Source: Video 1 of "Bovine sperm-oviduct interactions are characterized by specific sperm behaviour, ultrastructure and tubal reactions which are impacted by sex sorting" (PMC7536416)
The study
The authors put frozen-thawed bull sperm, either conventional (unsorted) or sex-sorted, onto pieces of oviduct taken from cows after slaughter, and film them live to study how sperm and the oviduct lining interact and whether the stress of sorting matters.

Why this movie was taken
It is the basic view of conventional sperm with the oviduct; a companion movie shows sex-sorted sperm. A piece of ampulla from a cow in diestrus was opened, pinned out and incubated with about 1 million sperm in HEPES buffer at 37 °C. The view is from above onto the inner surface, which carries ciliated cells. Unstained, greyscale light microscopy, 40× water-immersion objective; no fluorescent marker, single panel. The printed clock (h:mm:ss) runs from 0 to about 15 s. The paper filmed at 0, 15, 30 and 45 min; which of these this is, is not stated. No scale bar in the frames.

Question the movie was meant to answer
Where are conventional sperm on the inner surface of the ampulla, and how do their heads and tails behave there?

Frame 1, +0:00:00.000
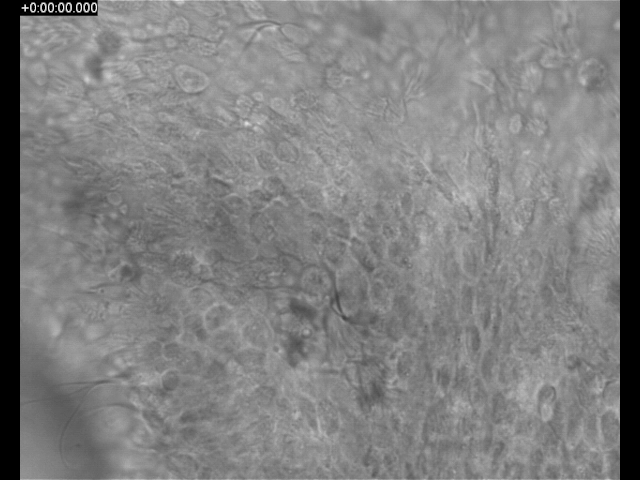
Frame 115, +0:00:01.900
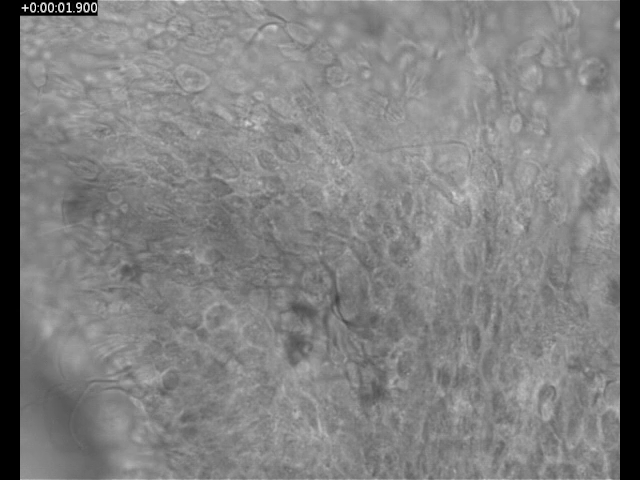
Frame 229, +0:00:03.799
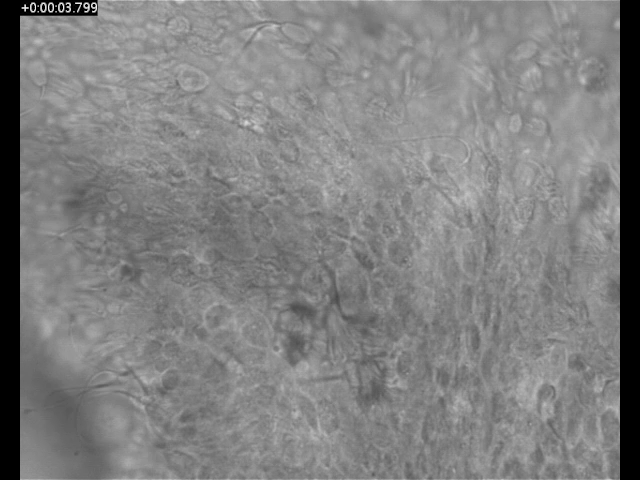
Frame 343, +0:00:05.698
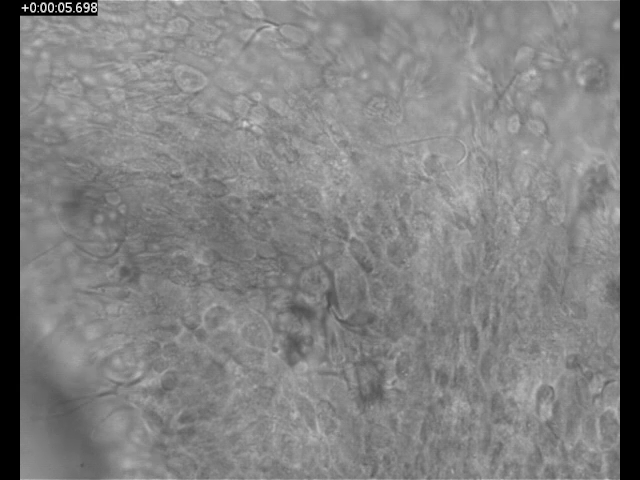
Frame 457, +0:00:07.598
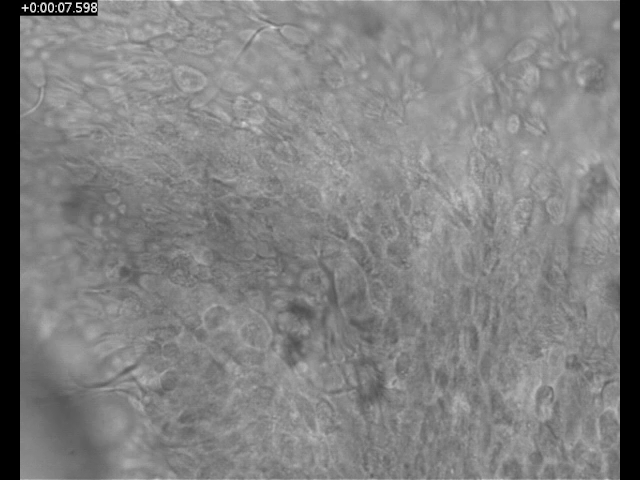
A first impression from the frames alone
The central sperm may be tethered backwards: the oval end swings while the tail-side stretch stays fixed. Seen: the stretch along the large cell stays put while the far part flips between a sharp kink (e.g. frames 154, 385, 693, 796, 875) and a straighter course (103, 334, 569, 822). The blurred oval lies beyond the strand's end when kinked and tilts up against the large cell when straight. Known: binding in the bovine oviduct is usually described as head to cilia with a free tail. Inference: if the oval is a head, this cell is held at its neck or tail, or by mucus, so holding here would not equal head binding. The alternative is a coalesced ciliary tuft carrying debris.

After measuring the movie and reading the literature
A beating clump, not clearly a backwards sperm
In the middle of one cow oviduct movie a dark strand flips to and fro beside a still stretch, but nothing shows that it is a sperm held by its tail, and the beat of one cell's cilia explains it at least as well.

The question is whether a bull sperm in the middle of this oviduct view is held by its tail while its head swings free. The deciding tests, a DNA or midpiece label or a focal stack, cannot be run on this movie. The count is one object in one movie. The movement is real; the backwards sperm is not shown.

What is seen. In the nine cited frames the strand beside the large oval cell is kinked, with a head-sized oval to its right, or straighter, with the oval blurred or tilted. After drift removal this is a steady beat at 11.5 Hz or its alias 18.5 Hz. Kink and oval are one oscillator, coherence 0.98. Through the cycle the oval changes strongly (similarity 0.95 to 0.53) and the upper stem does not (0.93-0.94). No locked movement is detected in three of three rows above y=285; it is detected in three of three rows below, growing to 1 px.

Two parts of the first reading weaken. The still stem is no stiller than ordinary cells next to it, so it may be a cell border or fold; nothing links it to the moving piece. And the oval is not followed along a swing: it returns to one spot within 0.2 px, then blurs.

What is untested is the cause. I favour a clumped ciliary tuft, about 50%. The beating area, 95 x 39 px, is elongated like seven other patches that I take to be cilia, and its frequency lies within their range. Against this, its area exceeds all seven, its frequency exceeds six of seven and is close to that of the top-left sperm (12.1 Hz), its rhythm is the sharpest of twelve regions, and the oval is head-sized. So an ordinary sperm with a rocking head stays at about 25%; the top-left sperm's head also sharpens and blurs. A sperm held by neck or tail is about 10%. Neither rhythm sharpness nor patch size separated clear sperm from supposed cilia.

Other movies. None of five showed a matching object, but only sampled frames were viewed and the Video 8 measurement failed.

Literature. Fig. 1a shows this field, circles two other sperm and leaves this strand unmarked. The text describes head-to-cilia binding and several kinds of moving head, not tail tethering. An earlier study of inflamed bovine oviducts describes sperm with head and tail stuck in mucus, and clumped cilia. The likely explanations are ordinary, so interest is low.

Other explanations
1. A sperm held in the usual way or lying among cilia, its rocking head being the oval and its tail out of focus (about 25%). FOR: head-like size; the top-left sperm's head (1 example) also sharpens and blurs while beating at 12.1 Hz. AGAINST: no free tail is seen leaving the oval.
2. Sperm tethered by neck or tail with the head free, the first reader's idea (about 10%). FOR: oval at the far end, still stretch at the near end, motion growing between. AGAINST: the stretch is indistinguishable from static tissue; continuity and head identity are not shown; the oval returns to one spot instead of being followed along a swing.
3. A sperm or debris carried passively by one cell's cilia (about 10%). FOR: the locked area extends past the oval to about (405, 345). AGAINST: not separable from the others without labels.
4. Drift, focus or coding artefact (about 5% or less). AGAINST: a narrow rhythm confined to one patch, with other frequencies in neighbours.

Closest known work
Nearest opened: PMC6659645 (keyword passages). In inflamed bovine oviducts most sperm lie flat with head and tail stuck in mucus, and ciliary clumping is described. Same: holding by mucus rather than the usual head binding, and clumped cilia, in cow oviduct. Differs: inflamed tissue, and no free head swinging from a fixed tail. PMC7536416 (source, opened): same field; does not discuss the central strand. PMC11584178 (abstract opening only): the mouse sperm hook aids attachment to the epithelium. PMC10293210, PMC8544518, PMC12278443 (abstract openings only): bovine sperm binding to oviduct cells. Two searches for tail-first attachment returned no such report, which is thin. What would be left as new is only the free-head geometry, and that is not demonstrated.

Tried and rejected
Drift and repeated frames as the cause: rejected. Separating 11.5 from 18.5 Hz with an assumed 10 ms clock grid: inconclusive; automatic clock reading was unreliable (144 of 450 values off). Rhythm sharpness as a sperm-versus-cilia test: not decisive, since five sperm regions gave 0.10-0.21 and supposed cilia or cell regions 0.13-0.31. Locked-area size: not decisive; the top-left sperm gave 60 x 33 px, inside the range of supposed cilia, and the top-right sperm only 15 x 14 px. Video 8 control: failed, whole-field movement gave domains of about 160 px. Phase folding of one comparison patch showed little visible change.

